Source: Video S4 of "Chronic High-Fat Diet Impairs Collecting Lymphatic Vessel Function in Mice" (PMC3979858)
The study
The authors feed mice normal chow or a high-fat diet (60% kcal from fat) from 4 weeks of age, then use near-infrared imaging of a lymphatic-specific tracer and tissue staining to ask whether diet-induced obesity affects the form and function of lymphatic vessels.

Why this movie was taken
It shows the lower limb of one living, anaesthetised male K14-VEGF-C mouse, a transgenic strain with an expanded network of dermal lymphatic vessels, after 17 weeks of high-fat diet. A chow-fed K14-VEGF-C mouse was filmed separately for comparison. The near-infrared tracer P20D680 (5 μL of 25 μM) was injected into the dorsal foot skin, and imaging began 30 s later. Single grey-scale panel from a fluorescence stereomicroscope (Cy5 filter set); brighter means more tracer signal. Acquired at 1 frame/s, played at 10x speed; 140 frames, with the printed clock running from 0 to about 2 min 19 s. Scale bar 2000 µm.

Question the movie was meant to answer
Where does the tracer signal appear in the lower limb after injection, and how does its distribution change over time?

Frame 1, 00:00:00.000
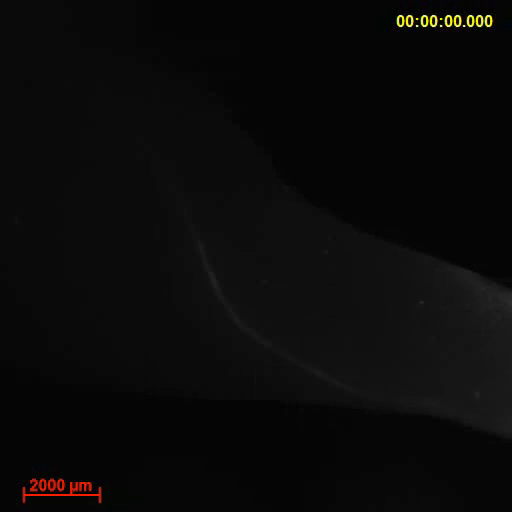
The lymphatic drainage of a hind limb is being tested by loading it from the foot. Normally, fluid and macromolecules leave the interstitium through blind-ended initial lymphatics in the dermis, pass through pre-collectors, and enter valved collecting vessels. Smooth muscle in the collector walls contracts rhythmically and pumps lymph toward the popliteal node and beyond. In this strain, basal keratinocytes secrete VEGF-C, which acts through VEGFR-3 on lymphatic endothelium and expands the dermal network. P20D680, a PEG-linked dye too large to enter blood capillaries readily, should follow the lymphatic route, so the movie can show whether, after 17 weeks of high-fat diet, tracer stays in a collector, fills dermal capillaries, or leaks into tissue.

Thirty seconds after injection, uptake and transport are already under way: one slender, curved vessel, most likely a collector, carries faint tracer along roughly 7 mm of leg and fades proximally, either because less tracer has arrived or because the vessel runs deeper. The tissue glows weakly and more strongly toward one end, presumably the injected foot. No dermal meshwork is resolved, which does not mean it is absent; it may simply not have filled. One frame cannot show flow direction or pumping.

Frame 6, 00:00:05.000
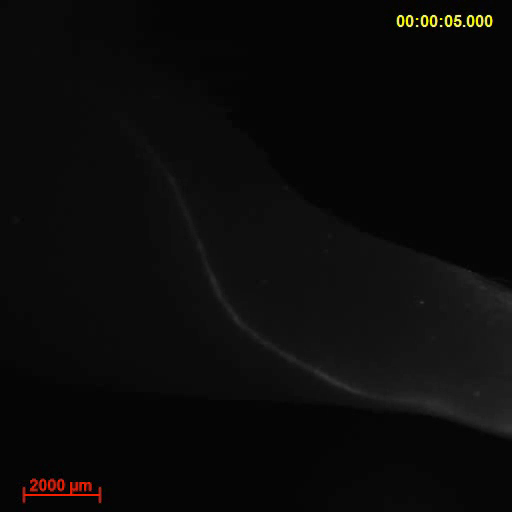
The collector is loading with tracer and carrying it up the leg. Within the first second or two its foot-side segment brightens, and by 3 s a continuous line can be followed along the limb margin toward the foot. Proximally, the clearly lit stretch lengthens by roughly 1-2 mm over the same few seconds, supporting foot-to-body transport. This makes incomplete filling the better explanation for the earlier proximal fade, although the far end may still run deep.

The tracer probably enters through initial lymphatics in the foot, where fluid injected into the tissue raises interstitial pressure and helps open their flap-like endothelial junctions. That pressure could drive this early filling without much muscular pumping. The rise is fairly smooth, with no repeating packets, so contraction cannot be judged yet.

The collector keeps a narrow outline, and no side branches or dermal meshwork light up: so far there is no visible leak or backflow into skin capillaries.

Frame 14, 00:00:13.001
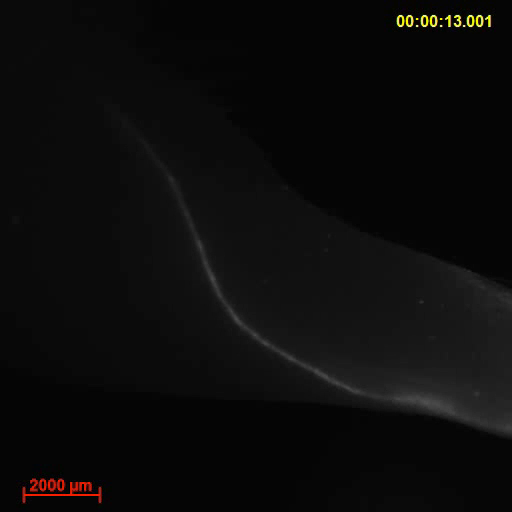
The collector now receives tracer in pulses rather than as a steadily rising column. Between 5 and about 9 s, its foot-side half dims while the stretch above the bend stays comparatively bright, as expected if one bolus moves up the leg with less tracer behind it. By 12 s a new load brightens the segment along the limb margin near the foot, and a second later the vessel up to and past the bend is brighter than at 5 s.

This modifies the earlier impression of smooth filling. Collecting-vessel muscle may be contracting and emptying one valved segment into the next, but a single dim-and-refill cycle cannot establish a rhythm. Uneven release from the pressurised foot could look similar, and no change in vessel width is resolved.

The tracer still follows one narrow route up the leg. The broader glow near the foot could be a deeper, blurred vessel or tracer in nearby tissue; no dermal network is visible.

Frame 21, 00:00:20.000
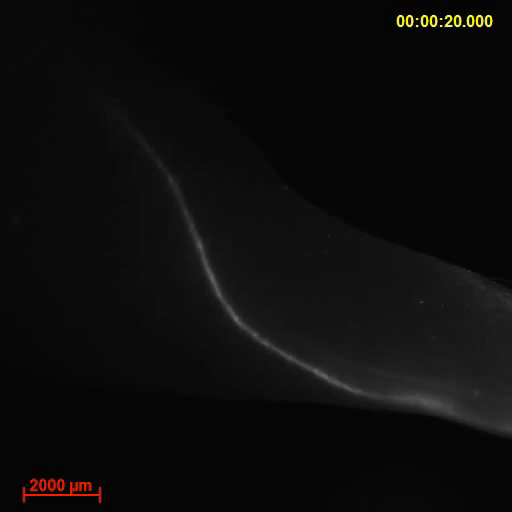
The collector goes through a second emptying and refilling, which strengthens the case for pulsed transport. The load present at 13-14 s moves on: by 15-16 s the vessel around the bend dims while its more proximal stretch stays comparatively visible. A new load follows, and by 19-20 s the vessel from the limb margin to beyond the bend is brighter than at any earlier point. The two refills are roughly 7 s apart, a plausible interval for spontaneous contractions of collector muscle, with valves limiting backflow. Two cycles still do not prove a rhythm, and no wall movement is resolved, so surges from the injected foot remain possible. The brighter second peak probably means that more concentrated tracer is entering from the foot.

Near the foot, a faint streak now runs beside the main collector. It may be a second collector or a pre-collector beginning to fill. It is a single line, not a meshwork, so it does not by itself indicate backflow into dermal capillaries.

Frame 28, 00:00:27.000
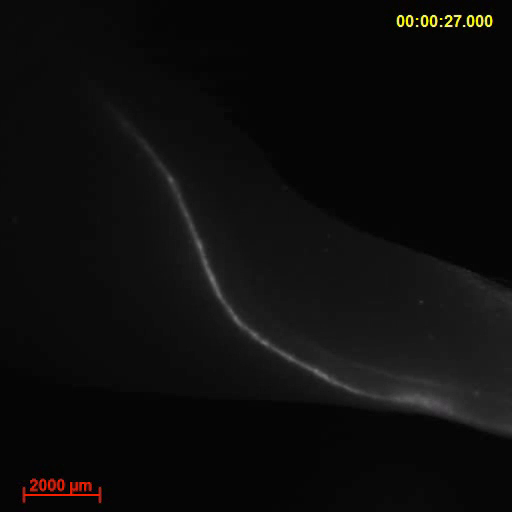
The collector empties one sharply bounded stretch and refills it. The load present at 20-21 s leaves the vessel between the bend and a point about 0.8 mm short of the proximal kink: that stretch loses nearly 40% of its signal by 23-24 s, while lymph beyond that point brightens toward the body and the foot-side stretch stays full. Dilute lymph washing in from the foot should have dimmed the foot-side stretch first, so contraction of one segment, with a valve near its body-side end, fits better than surges from the foot. Neither valve nor wall movement is seen directly. The previous emptying was about 8 s earlier, close to the spacing so far, and by 27 s the stretch is full again and still brightening.

A small bright point persists at the proximal kink, possibly a valve sinus where lymph is held, or simply where the vessel runs closer to the skin. The emptying stops before it, so it need not be the boundary.

Near the foot, the parallel streak is clearer and can be followed about 1 mm farther toward the bend. This supports a second draining vessel being recruited. Its single, linear course still gives no sign of dermal backflow.

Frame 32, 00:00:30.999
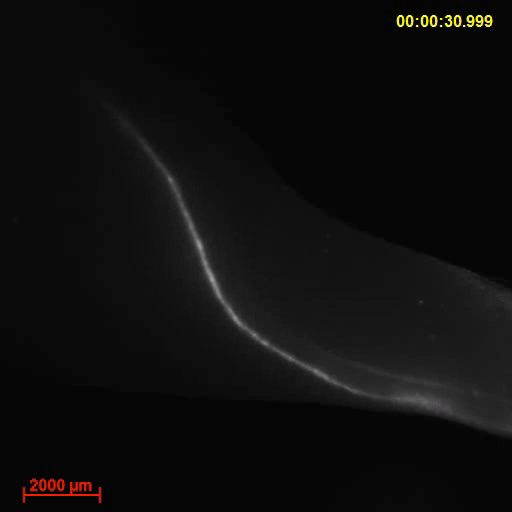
The collector stays loaded through this interval. The stretch from the bend to the proximal kink holds its signal and brightens slightly up to 31 s, without the clear dimming of earlier cycles. At the earlier 7 s spacing, emptying would be due at about 30-31 s, so it may be late or weak. Alternatively, lymph on both sides of each pulse may now carry similar amounts of tracer, so that contraction changes brightness little even if pumping continues. This tempers the earlier case for a regular rhythm, which rested on only three cycles, but it does not show that the muscle has stopped contracting.

The second vessel near the foot continues to fill: its line is clearer and now traceable farther both toward the foot and toward the bend. Recruiting a parallel route would share the load from the injected tissue, though a junction with the main collector is not resolved. Both routes remain narrow, with no visible leak or dermal meshwork.

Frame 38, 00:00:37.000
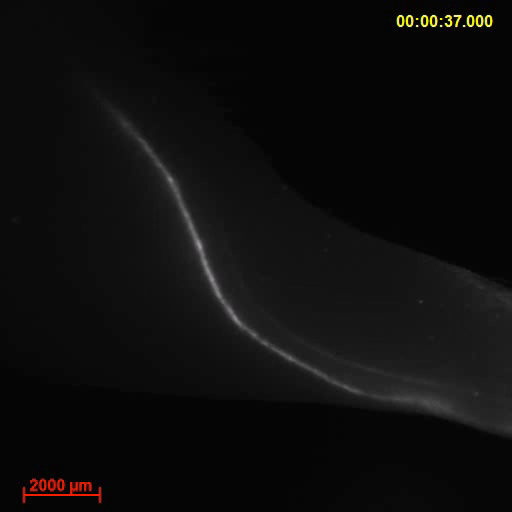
The main collector empties in sequence from its body end toward the foot, against the direction of lymph flow. The segment beyond the kink loses about a third of its signal by 32-33 s, the stretch below the kink dims at 33-34 s, the bend at 34-35 s and the foot-side stretch at 36-37 s: a front covering roughly 7 mm in 5 s, or about 1.3 mm/s. Dilute lymph arriving from the foot would dim the vessel in the opposite order, so the likelier cause is a contraction wave conducted backward along the wall muscle, with valves still directing lymph forward. Retrograde conduction is known in lymphatics and was the usual direction in one in vivo study of mouse popliteal collectors [PMC12148206]. The segment beyond the kink refills by 36-37 s to above its earlier level. This emptying comes about 11 s after the last, so the 7-8 s spacing is not strict.

The second vessel is now carrying tracer well up the leg. Its faint leading part advances about 2 mm or more in 6 s, curving round the inside of the bend, while its foot-side stretch weakens. That suggests a bolus moving proximally, and the long parallel course makes a second collector more likely than a short pre-collector. Neither vessel shows visible leakage or a filled dermal meshwork.

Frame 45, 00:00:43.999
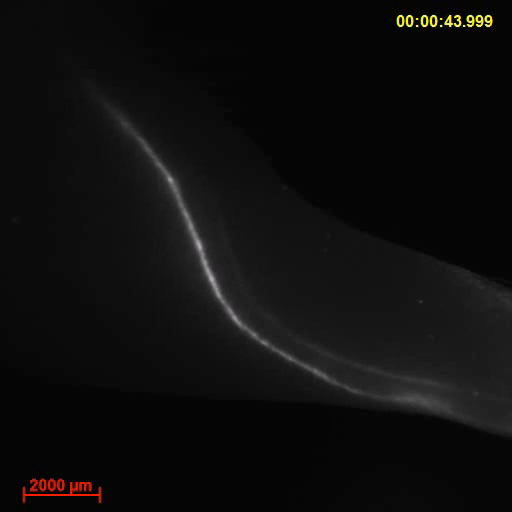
The second collector receives a fresh load and delivers tracer past the bend. Its line is weak around 38-40 s, then its foot-side stretch brightens from about 42 s. By 44 s its faint proximal part can be followed roughly 2 mm farther up the leg, still beside the main vessel and without a visible junction. This dim-then-refill sequence suggests that the second vessel is also fed in pulses. It could have its own contractile segments, or it could be passively receiving surges from the foot; one cycle cannot separate these.

The main collector's bend strengthens to about 40-42 s and stays bright, while its foot-side stretch weakens slightly by 44 s, as expected if a load has moved into the bend. The change is mild, so it adds little about contraction timing.

Two roughly parallel collectors now share drainage of the foot. Tracer stays in these narrow lines, with no visible leak or filling of the dermal network.

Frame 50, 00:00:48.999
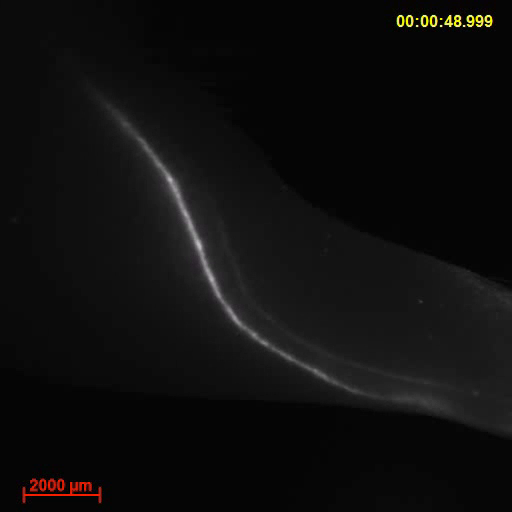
The main collector moves its load up the leg. The stretch from above the bend to the proximal kink gradually brightens, most clearly by 48-49 s, while the foot-side stretch along the limb margin weakens slightly. The vessel above the bend also looks a little fuller. Filling before the next contraction could distend it, but a brighter line looks wider through blur alone, so this is not evidence of wall movement. The bend does not empty, probably because tracer-rich lymph now fills the vessel between pulses.

The second collector shows the same shift more faintly. The foot-side load seen at 44 s fades over the next few seconds, and its proximal part beside the main vessel is slightly clearer by 49 s. That fits a bolus passing up this vessel, but contraction and surges from the foot remain hard to separate.

Tracer still keeps to the two lines, with no visible dermal meshwork or spreading leak.

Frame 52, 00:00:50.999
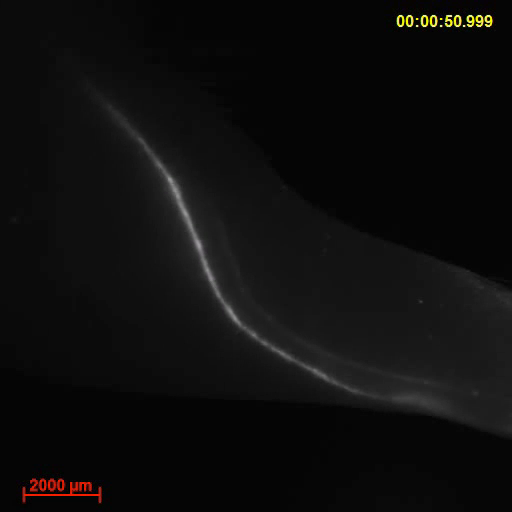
The main collector releases part of its load along most of its length at nearly the same time. Over these 2 s the stretch between the bend and the kink loses about a fifth of its signal and the segment beyond the kink about a quarter, while the bend dims by about a tenth. Only the short length at the kink stays bright to 50 s before it too dims. The second collector alongside holds steady, so the fall belongs to the main vessel rather than to the lighting.

A front of dilute lymph from the foot should take several seconds to pass these millimetres, so contraction starting almost together in several segments is the better guess, with lymph briefly gathered at the kink as they empty. At one frame per second, however, a fast wave and a simultaneous squeeze look alike, and this event shows no clear alternation between the two sides of the kink. Neither vessel shows tracer spreading into a dermal meshwork.

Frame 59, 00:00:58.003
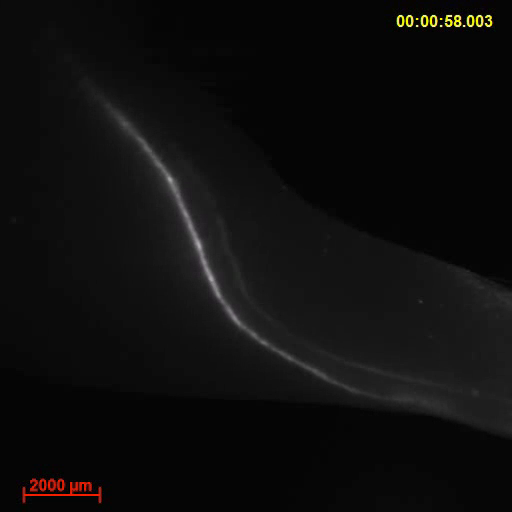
The main collector refills on both sides of the proximal kink together. From 52 to 58 s the stretch between bend and kink brightens by about a tenth to a fifth and the segment beyond the kink by about a third, while the limb-margin part near the foot weakens. Lymph from the foot-side part has therefore probably moved up to refill the segments above, with no segment seen to empty above the bend in this interval.

The second collector receives another load and sends it up quickly. It is weak at 51-52 s, brightens near the foot to about 55-56 s, and by 58 s its faint tip is level with the kink, nearly 2 mm farther than before; the load covers 5-6 mm in about 3 s, or roughly 2 mm/s. Its previous loads peaked near 30 and 45 s, so the spacing is 10-15 s and not fixed. Its foot-side part brightens while that of the main vessel weakens, so a single surge from the foot feeding both is less likely; separate pumping or unequal inflow is probable.

Dermal capillaries still show no visible filling.

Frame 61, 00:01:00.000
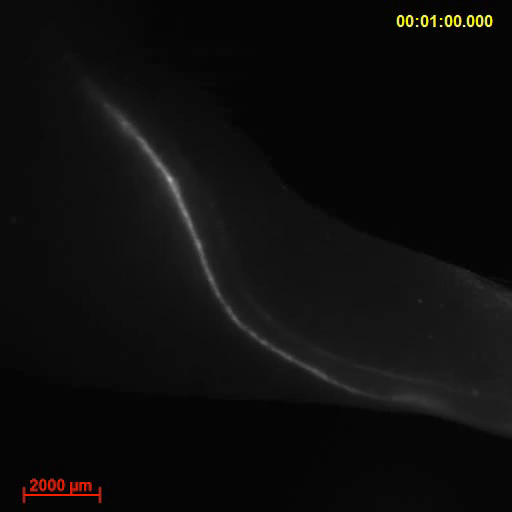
Both collectors are clearing their latest loads toward the body. In the second collector, the stretch beside the main vessel fades at 59 s and is barely traceable by 60 s, only a few seconds after it filled, while its foot-side part weakens less. Such quick clearing along 2-3 mm fits a short bolus being expelled, perhaps by contraction of the wall muscle, with little tracer following. The bolus cannot be clearly followed farther up, so more dilute lymph washing through remains possible.

The main collector dims from the bend to just below the kink, mostly between 59 and 60 s, while the segment beyond the kink becomes brighter and fuller. The loss begins above the bend, and the foot-side stretch still keeps its load, so this is a local handover between segments rather than dilution from the foot. It stops at about the same place, short of the kink, as the emptying near 23 s, which supports a valve there. The lower stretch also looks thinner, but dimming alone could give that impression.

The fading leaves no spreading haze or dermal meshwork around the second vessel, so visible leakage does not explain its loss of tracer.

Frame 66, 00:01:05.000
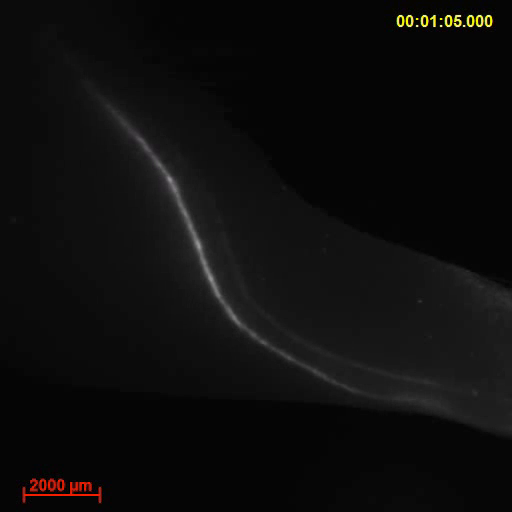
The main collector's emptying spreads outward from where it began while that stretch refills. The loss that started between bend and kink at about 59-60 s reaches the foot-side stretch at 61-62 s and the segment beyond the kink at 62-64 s, which dims by about a third. Meanwhile the vessel from the bend to just below the kink rises to nearly twice its 61 s signal. Movement of the loss both toward the foot and toward the body is not what a wash of dilute lymph would produce; it fits a contraction that starts mid-vessel and is conducted both ways through the wall muscle. With the upper segment emptying as the lower one fills, a closed valve between them is probable, though not resolved. The upper segment last emptied at about 50 s, some 12-13 s earlier.

The second collector becomes traceable round the inside of the bend again by 61 s and then stays steady at this faint level. It is probably residual lymph re-entering the cleared stretch rather than a new load.

Tracer stays in the two collectors, with no visible dermal filling.

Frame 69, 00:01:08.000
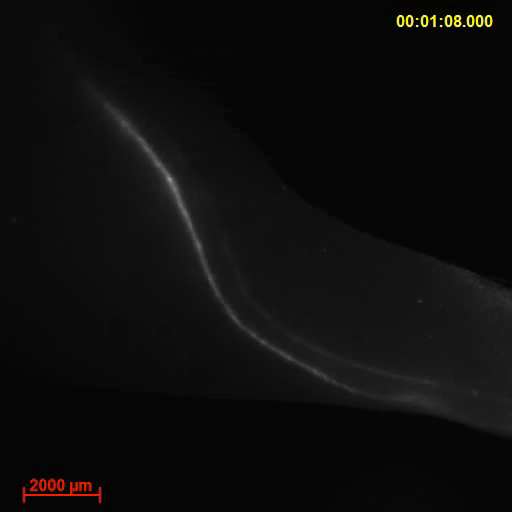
The main collector again moves its load across the proximal kink, this time with the emptying itself appearing to travel toward the body. The vessel is still full from the bend to the kink at 66 s. By 67 s the bend is dimming while the upper part of that stretch stays bright, and by 68 s the dimming reaches to just below the kink. Meanwhile the segment beyond the kink refills from 67 s. The foot-side stretch keeps most of its signal, so dilute lymph following from the foot is a weaker explanation than local expulsion, probably by a contraction spreading up the wall muscle. The lower stretch also looks thinner, but dimming could cause that.

The previous handover was at 58-60 s, so this cycle took roughly 8-9 s, close to the early spacing but not strictly regular.

The second collector weakens slightly around the bend and remains faintly traceable above it, too small a change to time a pulse. No dermal filling is visible.

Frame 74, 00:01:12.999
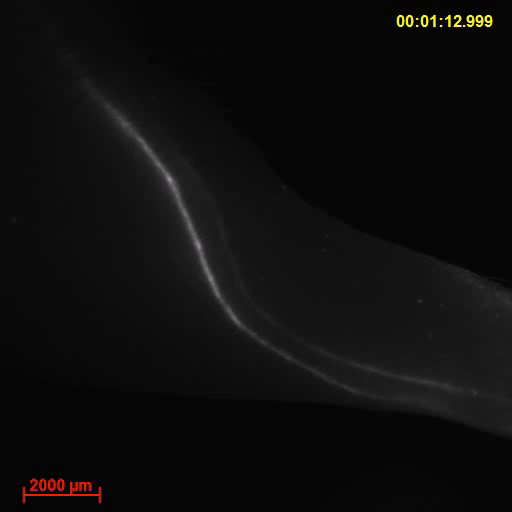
The second collector sends a new load up the leg, its clearest yet. Its foot-side stretch brightens from 69 s. The line round the inside of the bend strengthens by 71-72 s, then weakens by 73 s as faint tracer reaches about 2 mm farther, to about the level of the kink. This sequence fits a bolus moving at 1 mm/s or faster. The vessel's strongest loads now fall near 45, 55-57 and 71-72 s, about 10-11 and then 16 s apart, so it is fed in distinct pulses but not on a fixed beat.

The main collector refills from the bend to below the kink by 72-73 s as its foot-side stretch abruptly loses about a third of its signal, so lymph is probably advancing from one segment to the next. One vessel brightens near the foot as its neighbour fades there, which again argues against a shared surge and for separate pumping or unequal inflow. Contraction itself remains unresolved, and no dermal filling is visible.

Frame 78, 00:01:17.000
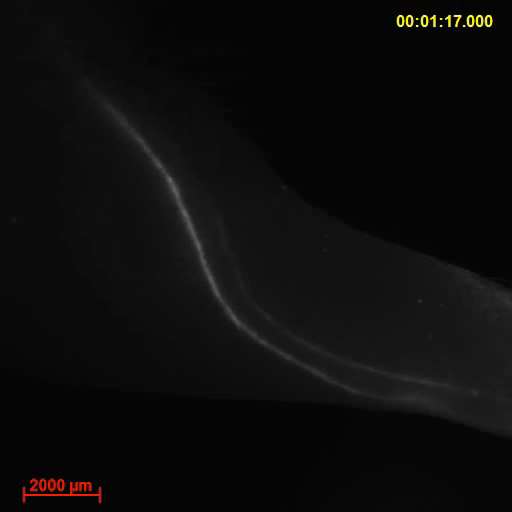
The main collector empties in a wave that travels from the foot side toward the body. The foot-side stretch had already dimmed at 72-73 s; the bend dims at 73-74 s, the stretch below the kink at 74-75 s, and the segment beyond the kink, still full at 75 s, loses about 40% of its signal by 77 s. That is roughly 6 mm in 4 s, about 1.5 mm/s. Dilute lymph coming from the foot would follow the same order, but the bend and foot-side stretch are already refilling by 76-77 s and the upper segment brightens just before it dims, so a contraction pushing lymph ahead of it fits better. This is opposite in direction to the emptying at 31-37 s, so the site that starts the contraction has probably shifted. The upper segment previously emptied near 50 and 62-64 s, giving a spacing of about 13 s there.

The second collector is nearly cleared round the inside of the bend at 74 s and returns there to a faint level by 75-77 s as its foot-side stretch weakens, probably lymph that followed the main bolus.

Neither vessel's dimming leaves a spreading haze or dermal meshwork, so onward transport explains the loss better than visible leakage.

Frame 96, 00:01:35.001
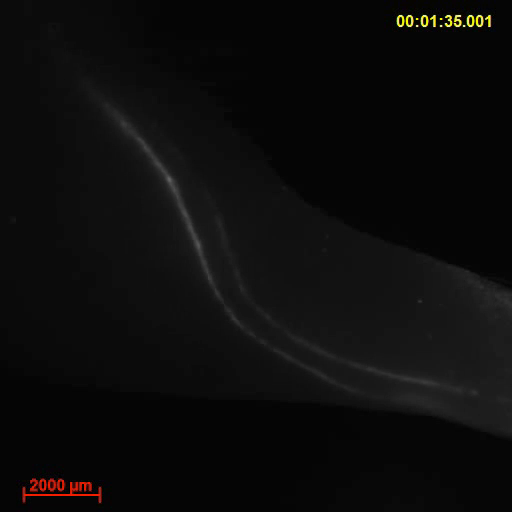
Drainage of the foot continues to shift toward the second collector. The main vessel's foot-side stretch, already far below its level at 48 s, falls by a further third or more between 80 and 95 s. Spanning several cycles, this decline points to less tracer entering that vessel, although lymph flow itself may not have fallen.

The main vessel still pumps: the segment beyond the kink empties at 85-88 s, about 10 s after its last emptying, while a short load sits at the bend until 88 s and then leaves. From 92 s the foot-side stretch dims again, followed by the bend at 93-94 s and the vessel just above it by 95 s, so another emptying wave appears to be moving toward the body. Part of the faintness at 95 s is therefore this passing wave.

The second collector carries a strong load at 85-87 s, about 15 s after the previous one. It brightens along the whole line from near the foot to about the kink's level within 2 s, then falls back to a foot-side level about a quarter higher than before and stays steady to 95 s. Opposite trends suggest separately fed vessels rather than falling foot pressure alone. Neither shows leakage or dermal filling.

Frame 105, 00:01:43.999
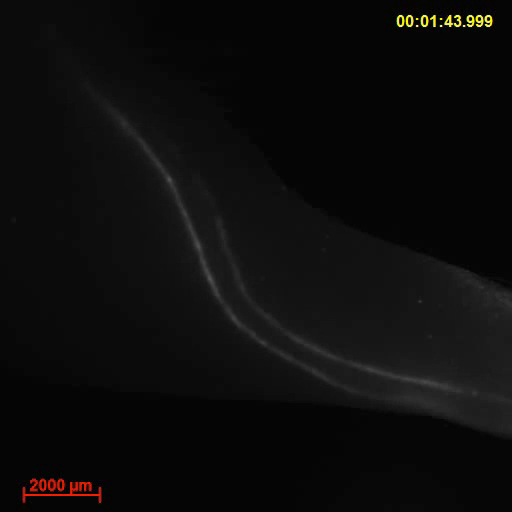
The main collector completes its emptying wave and refills from below. The stretch below the kink dims at 95-96 s and the segment beyond the kink, fullest at 96 s, dims at 97-98 s. Counting from the foot-side dimming at 92 s, the front has covered about 5.5 mm at roughly 1 mm/s toward the body, while the bend begins to refill behind it by 97-98 s. This fits a conducted contraction expelling lymph past valves, though neither is resolved. The refilled bend shows that the low signal at 95 s was partly a temporary emptying, but the vessel remains dimmer than at 80 s.

The second collector's lowest visible stretch, next to the foot, fades by 98-99 s, so its filled column ends abruptly there while lymph above holds steady. At 103-104 s a new load crosses this gap and brightens the line from the foot to about the kink's level, about 18 s after the last. Its foot-side part is now brighter than the main vessel's and stays filled between loads, so it is a sustained parallel route rather than a minor overflow. Neither collector shows leakage or dermal filling.

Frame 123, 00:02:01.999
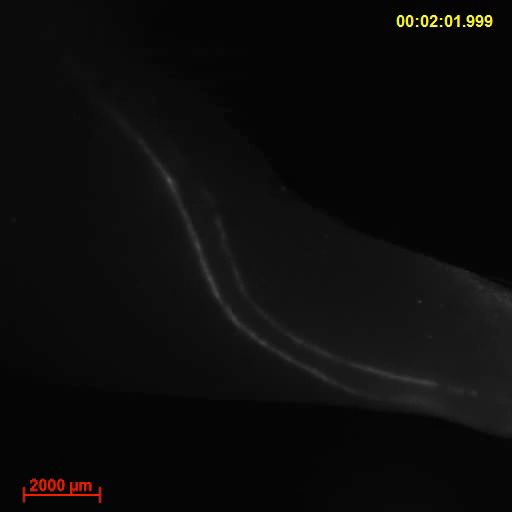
The second collector delivers its latest load beyond the kink's level, and its lowest stretch empties again behind it. The load passes the bend at 104-105 s; by 106-107 s its faint tip lies slightly above the kink's level while the stretch just below dims by about a third, as expected if that segment has expelled it. That segment refills by 108-109 s. Near the foot, the lowest stretch fades over the same few seconds and stays faint, so by 119-122 s the filled column ends abruptly with only faint spots below. The break lies where it did at 98-100 s. A valve holding the column above a drained segment would explain a fixed, recurring break, but so would a deeper stretch of vessel that shows only when rich lymph passes.

The main collector empties below the kink at 106-107 s as the segment beyond fills, and that segment dims by 109 s. After partial refilling it dims again at 121-122 s, about 12-13 s later. Its stretch from the limb margin through the bend is almost unchanged from 104 s, far below its level in the first minute, so the shift of tracer toward the second vessel persists. Neither shows visible leakage or dermal filling.

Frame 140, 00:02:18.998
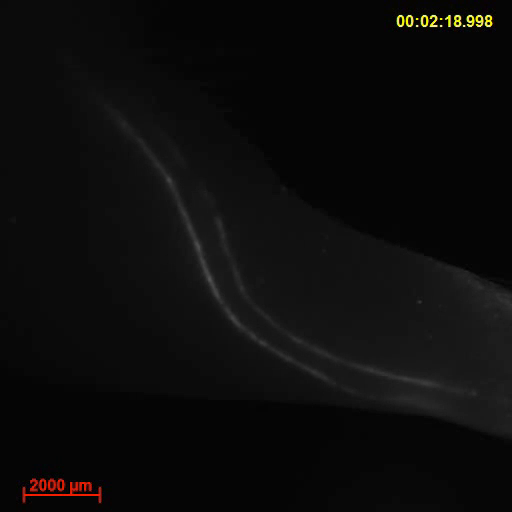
The second collector sends another load from the foot past the kink's level, about 22 s after the last. The gap near the foot is bridged at 124-128 s, the line brightens through the bend at 126-127 s, and at 127-128 s the tip strengthens above the kink's level as the stretch just below loses about half its signal; that stretch refills by 130 s. The gap then partly returns, so it is a recurring feature of the cycle rather than one passing empty segment: a valve-bounded segment filled only by each load, or a deeper stretch visible only then. By 139 s a separate faint streak lies above the break near the kink's level, with no resolved junction to the main vessel.

The main collector empties in a wave toward the body: the foot-side stretch dims at 122-123 s, the bend at 123-124 s, the stretch below the kink at 124-125 s and the segment beyond it at 127-128 s, about 1 mm/s. That last dimming comes only about 6 s after the one at 121-122 s, so 13 s is not a steady cycle. The upper segment has only partly refilled by 139 s, and both vessels change little from 133 s.

Overall, tracer stays in two collectors that transport in pulses, probably by conducted muscle contraction with valves. Visible leakage and dermal filling never appear; whether obesity explains this requires the chow-fed movie.

